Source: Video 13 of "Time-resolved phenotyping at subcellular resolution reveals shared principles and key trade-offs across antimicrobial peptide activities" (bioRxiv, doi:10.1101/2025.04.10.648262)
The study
The authors use time-lapse fluorescence microscopy to follow how antimicrobial peptides act on Escherichia coli, in sparse cells, dense populations and biofilms.

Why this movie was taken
It is one of a series of biofilm movies, each with a different peptide or none. E. coli ATCC 25922 carrying a GFP plasmid was grown for 3 h on glass in a chamber slide, washed, then filmed in static medium at 37°C. Cecropin A (CecA) was added at 2X MIC (MIC measured on a diluted culture) about 1 h after imaging began; a "+ CecA" label appears in treated frames. Green is GFP in the cells; magenta is SYTOX Orange, a dye used to report inner membrane permeabilization. Left: 3D side views of GFP (top) and SYTOX Orange (bottom). Right: top view overlay. Colour bars give intensity (GFP to 5000, SYTOX Orange to 20000 a.u.). Deconvolved widefield z-stacks, 0.6 µm steps, every 30 min; the printed clock runs from 00h 00m to 13h 30m. Scale bars 20 µm.

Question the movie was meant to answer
What happens over time to biofilm cell growth and inner membrane integrity when CecA is added?

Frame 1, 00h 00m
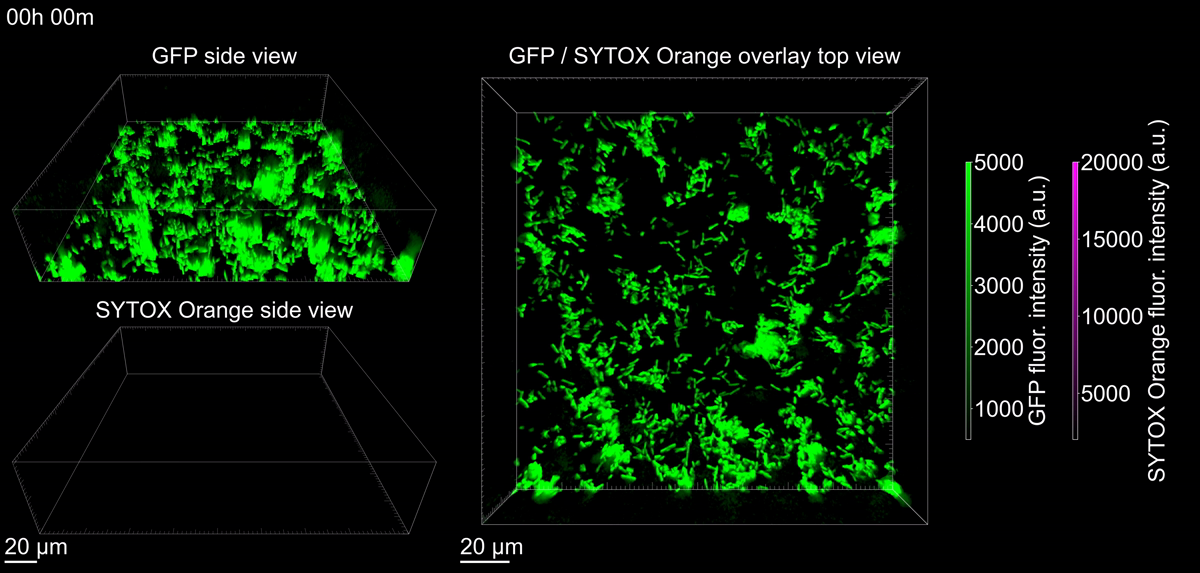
E. coli ATCC 25922 is at an early stage of surface colonization here, before any peptide. After 3 h of growth and a wash, the cells that remain are those holding to the glass or to each other. Many lie as single rods or loose groups on bare glass, and others have built dense clumps that rise into the medium in the side view, so this is a patchy young biofilm rather than a continuous mat. The clumps probably come from cells dividing in place and sticking together; matrix is unlabelled, so its contribution can't be judged.

Each rod is enclosed by an outer membrane, a thin wall and an inner membrane that keeps GFP in and SYTOX Orange out. The rods are filled with GFP and no SYTOX Orange signal shows at this display scale, as expected for intact inner membranes, provided the dye is already in the medium.

Cecropin A is a cationic, amphipathic peptide known to bind anionic lipopolysaccharide, cross the outer membrane and disrupt the inner one. Breached cells should then admit dye to their DNA and may leak GFP. Because cells also soak up peptide, a dose of 2X MIC measured on diluted cells may not suffice for this denser population; some could survive and regrow.

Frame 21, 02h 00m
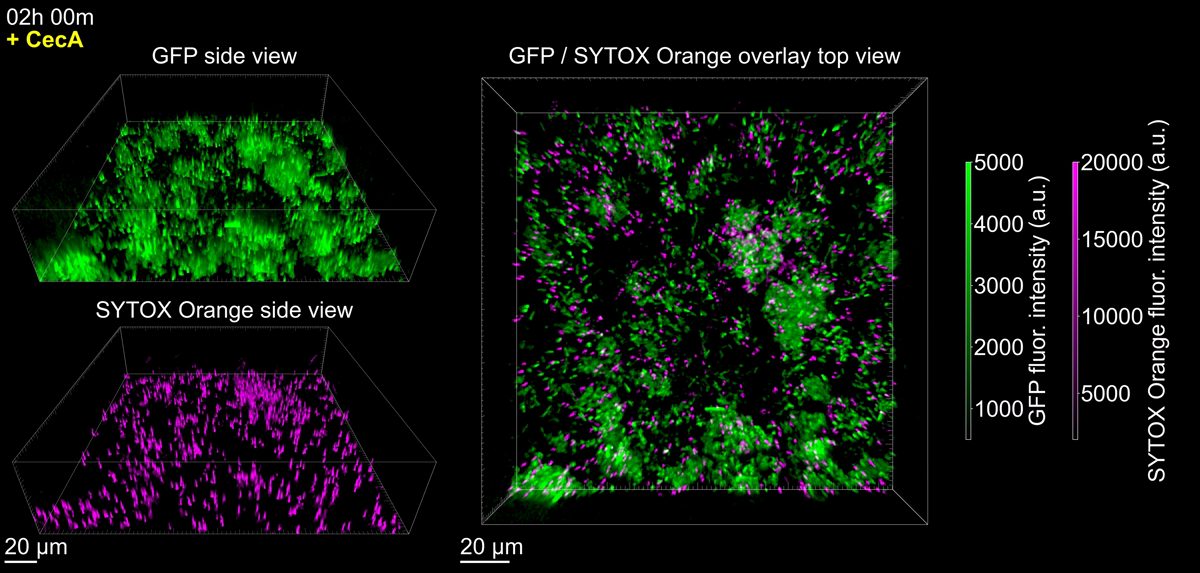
Cecropin A is breaching inner membranes, but only in part of the population. Before treatment the biofilm was growing: by 1 h the clumps had spread and filled in. The first SYTOX Orange-positive cells appear in the first treated frame at 1 h, some as dotted streaks that suggest permeabilized cells drifting through the medium. They are abundant by 1.5 h and more so by 2 h. A peptide-free biofilm from the same series stays almost dye-free, so the staining reflects the peptide. By 2 h just over half of the stained area shows little GFP and the rest still overlaps some, as expected if a breach admits the small dye first and lets GFP leak out later.

Many cells still hold GFP and exclude the dye, including most of the large central clump, perhaps because neighbours soak up peptide. A clump beside it was absent at 1 h and is there, partly stained, by 1.5 h. It probably settled there, so some stained cells may be arrivals rather than residents killed in place.

GFP also dims generally, but this began before peptide and the peptide-free biofilm dims just as much, so it doesn't report membrane damage. Biofilms arrested by other peptides keep their GFP in the same series, which argues against bleaching. Growing cells probably dilute GFP faster than they make it, or run short of the oxygen GFP needs to mature (PMC10623331).

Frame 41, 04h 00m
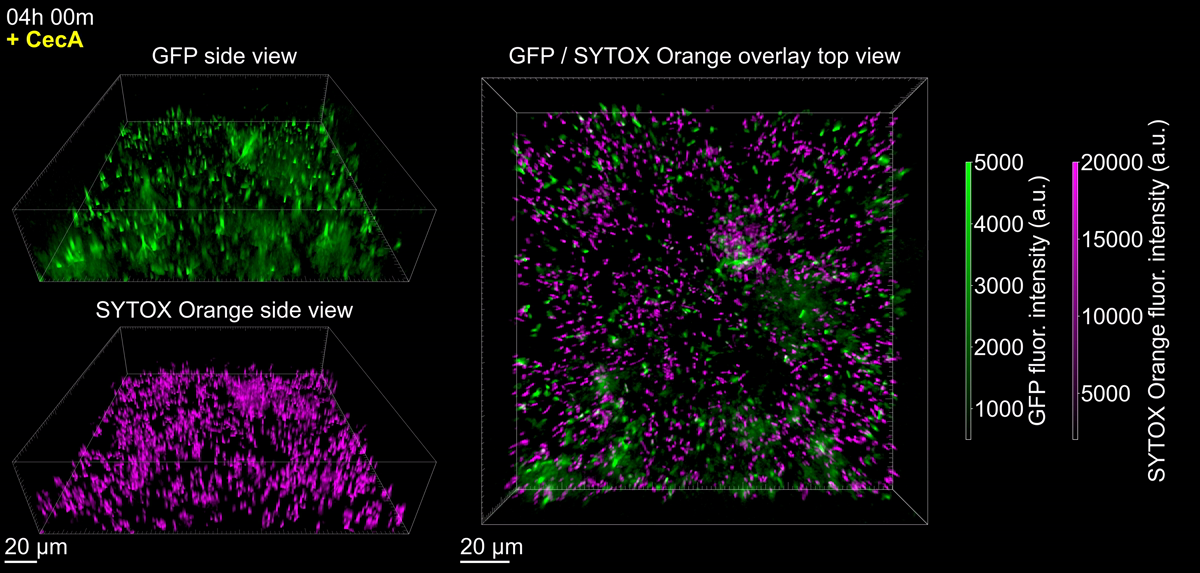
Cecropin A's damage now extends across most of the surface population, and the biofilm hasn't started to refill. By 4 h the peptide-free biofilm of the same series is already crowded with bright rods under a haze, so the peptide is delaying outgrowth here. SYTOX Orange-positive rods increase steadily until about 3 h and level off by 3.5-4 h. Places that become stained at 2.5-3 h were GFP-bright half an hour earlier more often than neighbouring places, and lose that excess as they stain, so many residents were probably permeabilized in place, though settling cells may add to the count. In other work with the peptide LL-37, each cell's breach took minutes but cells began at different times (PMC5509375). The hours-long rise here probably reflects a wider spread of the same kind.

The large central clump that excluded dye at 2 h has lost about three quarters of its 1 h GFP signal, yet dye never covers more than about a tenth of it, against nearly half of the settled clump beside it. Clumps in the peptide-free biofilm fade to a similar haze without dye, so this dimming isn't evidence of failing membranes. Dilution of GFP, low oxygen or dispersal could each contribute.

A minority of rods stays GFP-bright and unstained, and by 4 h some seem to sit above the surface layer. They are possible survivors, but growth isn't evident yet.

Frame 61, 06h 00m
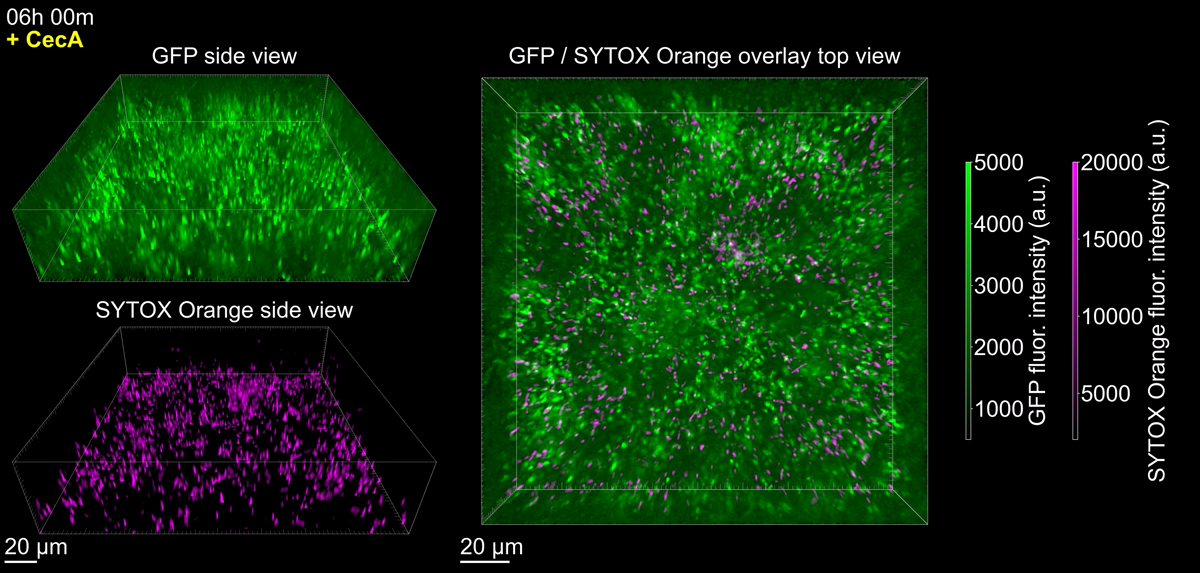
The E. coli population is rebounding in the presence of cecropin A, as GFP-filled, dye-excluding cells multiply or arrive faster than cells are newly permeabilized. A GFP haze appears above one edge at 4.5 h, shifting clouds follow by 5.5 h, and by 6 h many bright rods lie among the dead. A peptide-free biofilm goes through the same change, from fading clumps to haze and scattered bright rods, at about 3-3.5 h, so this looks like the usual outgrowth delayed by roughly 2 h or more. The early, mobile signal above the surface suggests that much of the regrowth is in loosely attached or floating cells, which then settle. At typical doubling times of 20-30 min, a few survivors could do this, although individual divisions aren't resolved. The diffuse part is probably out-of-focus cells rather than leaked GFP, since staining isn't rising.

SYTOX Orange-positive rods become fewer and dimmer after 4 h, and their stained area falls by nearly half by 6 h. Few of the rods stained at 4 h can be found in place at 6 h, so detachment or displacement probably contributes. DNA loss or dye dilution could add to it; bleaching is less likely, because stained rods in a growth-arrested biofilm of the same series stay bright for hours. Dying cells may have bound enough peptide to spare the survivors, as reported for LL-37 (PMC6298785); tolerance or peptide degradation could also contribute.

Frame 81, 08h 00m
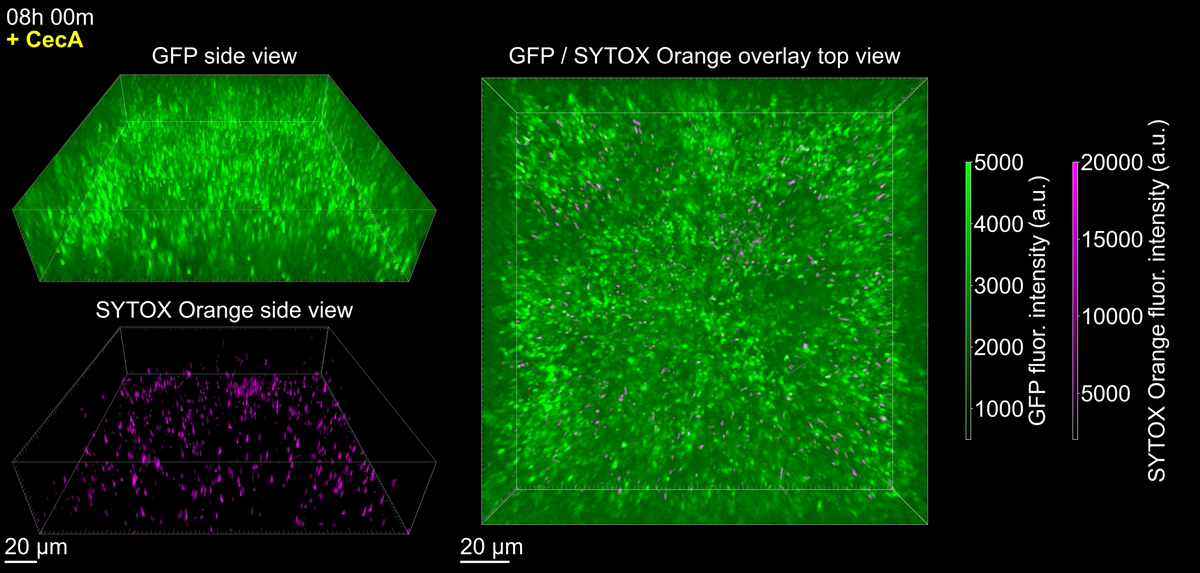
The surviving E. coli are recolonizing the surface and filling the medium above it, with no sign that cecropin A is still breaching many membranes. GFP-filled, dye-excluding rods fill most of the gaps between earlier patches, and the haze above them thickens at each half-hour. Many bright rods hold their positions between frames, so part of the population is attached, while the haze probably reflects floating cells. The visible gain is gradual, well short of the 16-fold or more expected from unrestricted 20-30 min doublings over 2 h. The peptide-free biofilm also brightens slowly once it has refilled, so the slow gain needn't be lingering inhibition. Crowding or limited oxygen and nutrients could slow growth, though out-of-focus cells and dispersal hide the true count.

SYTOX Orange signal falls steadily. About two thirds of the rods stained at 6 h are still in place at 7 h, but dimmer, and the stained clump fades where it lies, which favours DNA degradation or dye loss over wholesale detachment. Bleaching is less likely, since stained rods in a growth-arrested biofilm of the same series barely dim. Only a few rods stain anew, so active peptide may now be too scarce per cell, or these cells tolerate it; the movie can't separate the two.

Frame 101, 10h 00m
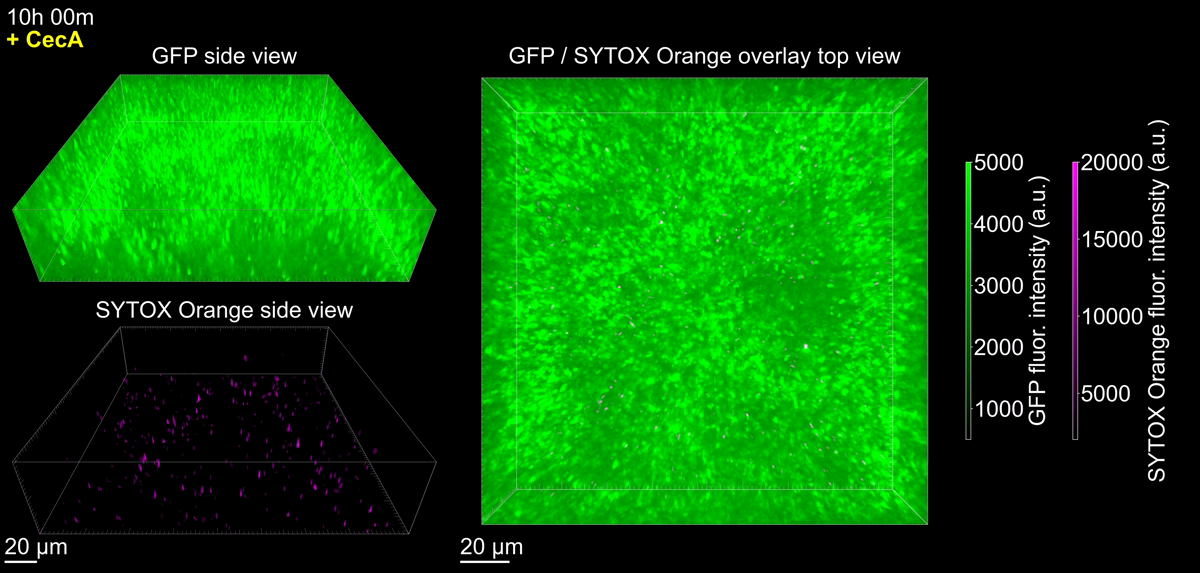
The surviving E. coli now dominate both the surface and the medium above it, and their membranes are holding despite cecropin A. GFP signal builds throughout the imaged depth, most strongly after 9 h, until single rods blur into a near-continuous layer. More cells are the likeliest cause, but slower-growing cells also dilute stable GFP less and can brighten individually. Out-of-focus light and signal nearing the display maximum make the doubling rate unreadable. A patch where the large unstained clump stood, next to the old stained one, still has few distinct bright rods. Early clump sites also stay dimmer than their surroundings in the peptide-free biofilm, so this is probably not bound peptide; the dim older cells or their matrix may still occupy the glass.

SYTOX Orange-positive cells keep dwindling, also in the separate dye view, so GFP isn't simply masking them. Many stained rods shrink to small points in place, and the stained clump nearly disappears, consistent with dead cells losing DNA or dye. The remaining stained cells lie mostly near the glass, while the expanding population above stays unstained. This looks like outgrowth past an exhausted or tolerated dose, though neither is measured here.

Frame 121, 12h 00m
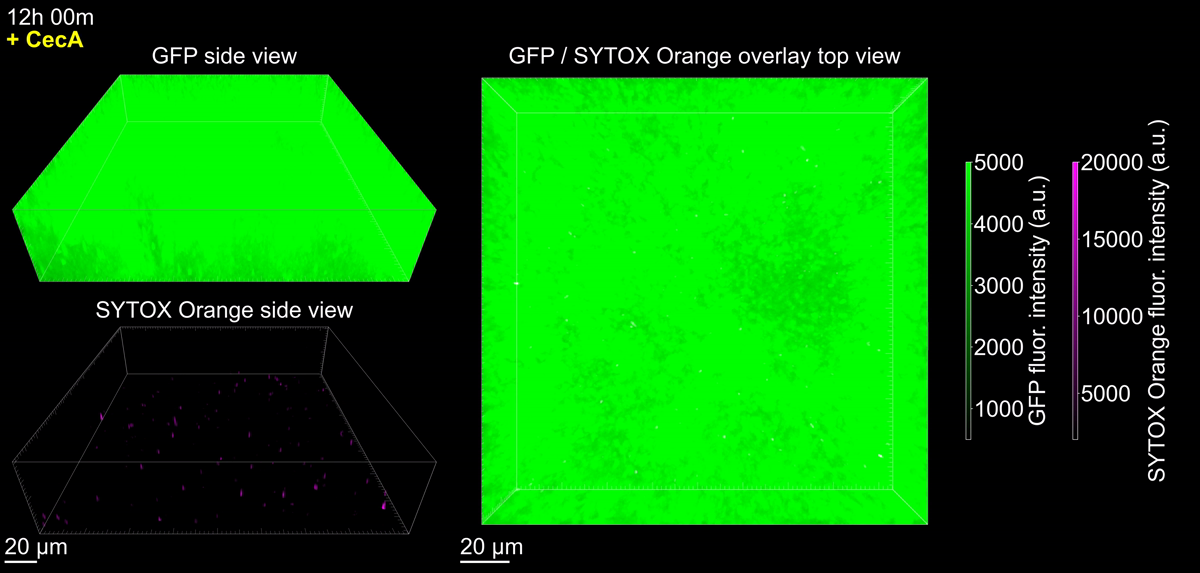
The surviving E. coli have grown into a dense, mostly membrane-intact population despite cecropin A. GFP keeps rising at every half-hour from 10 to 11.5 h, somewhat faster toward the end, and by 11.5 h it reaches the display maximum across much of the field. The sudden look of that step is mostly clipping: the displayed signal had been climbing steadily and now crosses the limit in many places at once. The peptide-free biofilm fills its display in the same way about 3 h earlier. More cells, more GFP per cell as growth slows, or both could drive the rise, and clipping hides further growth. By 12 h the rise has stalled or slightly reversed in patches. GFP remains lower near the glass, and the patch over the faded central clump is still the dimmest, so much of the biomass probably sits above the surface.

SYTOX Orange-positive cells keep declining in the separate view, leaving scattered points mainly near the glass. A few appear anew and persist, so occasional cells may still be permeabilized or may settle already dead, but no second killing wave follows. Membrane integrity and outgrowth together show that this dose did not clear the biofilm.

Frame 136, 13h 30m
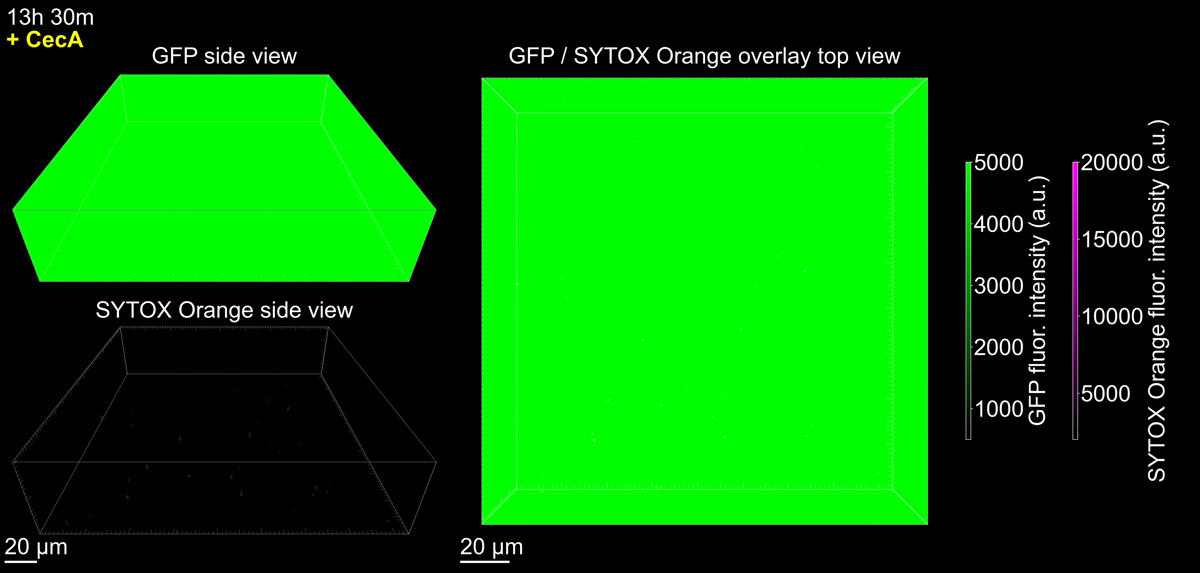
The surviving E. coli end the movie as a crowded population whose inner membranes mostly still exclude SYTOX Orange, so cecropin A's damage was extensive but temporary at the population level. The stall at 12 h was brief: by 12.5 h GFP reaches the display maximum almost everywhere, including near the glass and in all but a trace of the sparse patch, which disappears by 13 h. More cells or more GFP per cell could both do this, and out-of-focus light from crowded cells above may fill the remaining gaps. Clipping then hides whether growth continues or stops, and how much of the biomass is attached.

SYTOX Orange-positive points dwindle further and dim. Some hold position as they fade, probably old dead cells losing DNA or dye; a few appear at 13 h and are gone by 13.5 h, perhaps drifting remnants. Dye depletion or light scattering by the dense culture could also weaken the signal, so rare new breaches may be missed, but no second killing wave is visible.

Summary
E. coli keeps GFP in and SYTOX Orange out as long as its inner membrane is intact, and cecropin A is known to disrupt that barrier. At 0 h, the young biofilm was a patchwork of attached rods and clumps, all dye-excluding, and it grew until about 1 h. SYTOX Orange-positive cells first appeared around 1 h and became widespread by 3-4 h. GFP faded over the same hours, but it faded as much in a peptide-free biofilm, so the dye is the real sign of damage. A minority of rods stayed GFP-bright and unstained. From about 4.5 h, GFP haze appeared above the surface while stained cells declined. By 8 h, dye-excluding rods had recolonized most of the glass beneath a hazy upper population, and by 10 h they formed a near-continuous layer. GFP reached its display limit almost everywhere by 12.5-13.5 h, with only faint stained points left. Survivors probably outgrew a dose depleted by binding to cells, as reported for LL-37 (PMC6298785), although tolerance or peptide degradation remains possible.

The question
Cecropin A permeabilized the inner membranes of many surface cells and delayed outgrowth, but growth resumed and the later population mostly excluded dye. The contrast between 0 h and 4 h clearly shows damage, and 8, 10 and 13.5 h clearly show recovery. The peptide-free biofilm of the series starts to refill about 2 h earlier and fills the display by 9.5 h instead of 12.5 h, so the delay is roughly 2-3 h, from one field each. The movie doesn't give the surviving fraction, since settling, detachment and dye loss all change the stained count. Nor does it separate regrowth of attached biofilm from floating cells, or measure late growth once GFP is clipped.

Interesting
First, the large central clump lost most of its GFP by 4 h with little staining. Peptide-free clumps fade the same way, while biofilms arrested by other peptides keep their GFP, so neither membrane damage nor bleaching explains it well. I am fairly sure of that and unsure of the cause; GFP dilution by growth or low oxygen are guesses. An oxygen-independent reporter and a DNA label would test them.

Second, much of the early rebound appeared above the surface, so loosely attached or floating survivors may have reseeded the glass. Confidence is moderate, because out-of-focus light blurs depth. Washing away floating cells at 4 h, or tracking photoconverted cells, would show their contribution. Rechallenging regrown cells with fresh peptide would separate tolerance from depletion.

Third, the site of that faded clump had few bright rods until about 13 h. Early clump sites also stay dimmer without peptide, so bound peptide is an unlikely cause; dim older cells or matrix may still hold the glass. Confidence is high for the lag and low for the cause. A membrane or matrix stain and replicate fields could test it.

